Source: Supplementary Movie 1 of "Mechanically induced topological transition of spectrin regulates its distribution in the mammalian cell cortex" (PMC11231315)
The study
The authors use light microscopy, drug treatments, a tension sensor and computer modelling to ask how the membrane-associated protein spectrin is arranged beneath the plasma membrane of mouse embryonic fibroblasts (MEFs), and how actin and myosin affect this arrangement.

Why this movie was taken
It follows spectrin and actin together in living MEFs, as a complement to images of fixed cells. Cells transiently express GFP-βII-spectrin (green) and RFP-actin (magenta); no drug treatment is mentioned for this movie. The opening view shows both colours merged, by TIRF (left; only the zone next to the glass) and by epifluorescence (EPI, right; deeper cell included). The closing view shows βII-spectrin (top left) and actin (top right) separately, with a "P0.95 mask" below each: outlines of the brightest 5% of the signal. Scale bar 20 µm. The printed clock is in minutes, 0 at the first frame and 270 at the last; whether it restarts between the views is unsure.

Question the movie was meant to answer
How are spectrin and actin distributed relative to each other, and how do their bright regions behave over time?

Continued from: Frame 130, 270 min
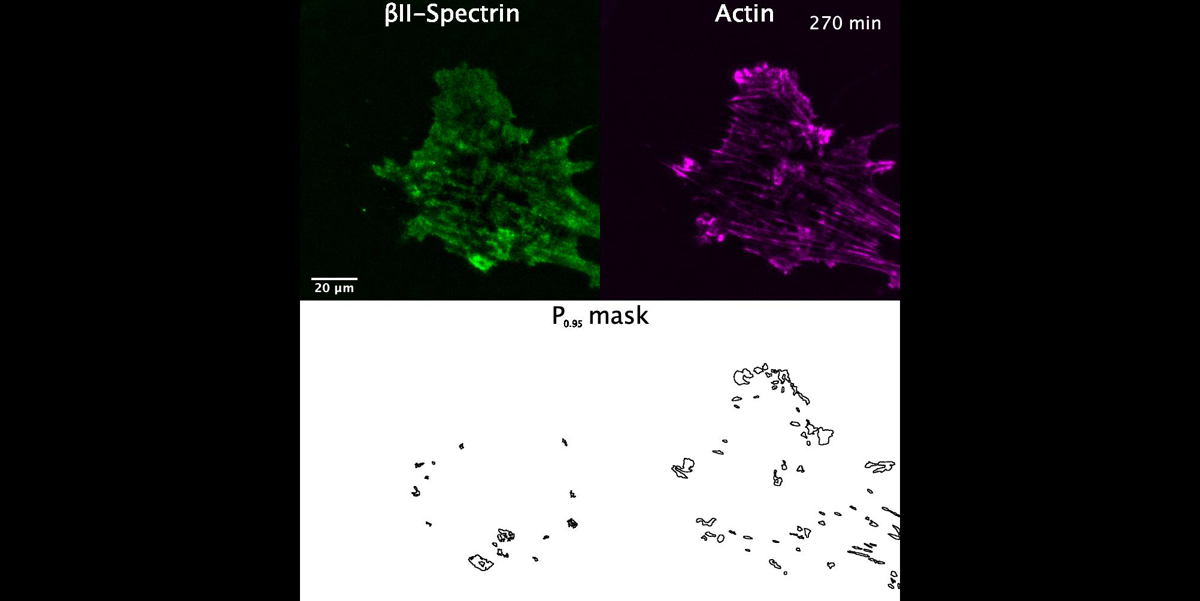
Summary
The fibroblast couples a contractile, protrusive actin network to a spectrin mesh that, from other work, cross-links short actin filaments and binds the membrane. At 0 min, stress fibres cross the spread cell and βII-spectrin forms patches that are densest toward the periphery. The cell then changes polarity repeatedly. A lamella advances about 16 µm from one margin within 10 min while the opposite lobe collapses by about 25 min. From 125–150 min the withdrawn side protrudes about 23 µm instead, and stress fibres cross that lamella by 175 min. It narrows after about 185 min and collapses to a spike by 225 min. A fresh lobe beside it then advances nearly 30 µm by 270 min as the opposite margin withdraws.

Actin dominates new rims, probably through branched assembly. βII-spectrin fills the lamellae at moderate density, sometimes within 5–10 min, and is moderately enriched near the glass at retracting edges, most clearly after about 110 min. The second view apparently replays the same cell with its channels separated, so it is not an independent repeat.

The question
The movie answers partly. The brightest regions of the two proteins mostly differ: actin's form long bundles and ruffling rims, spectrin's form small irregular clusters. They are not mutually exclusive. About 9–17% of each protein's brightest 5% is shared, above the 5% expected by chance, and spectrin along stress fibres is 1.2–2 times the flanking signal where actin is three- to fivefold brighter. Endogenous staining shows fibres devoid of βII-spectrin (PMC7547731); overexpression or closer glass contact may blur that here.

The bright regions remodel over tens of minutes. Actin follows ruffles, rims and bundles. Spectrin at retracting edges averages about 1.4 times the cell mean, against 1.1 at advancing ones, while actin shows the reverse. Before 105 min the spectrin difference is small, and its largest masked cluster at 75 min lies behind a protruding lobe.

One overexpressing cell, without drug treatment, cannot show whether actin or myosin causes this. Signal fades by about a third and masked spectrin shrinks from about 13–20% of the cell to 3%, so loss from the mask is not always relocation. Some bright spots stay fixed on the glass in both channels while the cell remodels above them, pointing to contact or illumination effects.

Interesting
Spectrin gathers repeatedly during withdrawal: around the spike at 25–50 min, in the collapsing lamella at 200–225 min and at the opposite margin from 235 min. I am fairly confident of the enrichment, but not of compaction: one lobe became spectrin-rich as its ruffling subsided, and the final patch is far stronger in TIRF than in epifluorescence. In spreading MEFs, enrichment at retracting edges persists under blebbistatin (PMC7547731), so myosin may not be required. Ratio imaging against a membrane marker, with FRAP and myosin inhibition, would separate these causes.

Actin clusters near the nucleus flare at 115–120 min, at 200 min and again by 265–270 min; the first two fade within about 10 min. In the clearest, spectrin rises two- to threefold, less than actin. They could be podosome-like or endocytic structures, or brief membrane approach to the glass. Their recurrence is clear; their identity is uncertain. Cortactin, Tks5 and clathrin markers, with a membrane marker and Arp2/3 inhibition, would test this.

Protrusion switches sides repeatedly, and rival lamellae coexist near 240 min before one narrows. Competition for Rac activity or membrane tension could cause this; confidence is low from one cell. Rac and tension sensors, with local Rac photoactivation and spectrin knockdown, would test both competition and spectrin's role.

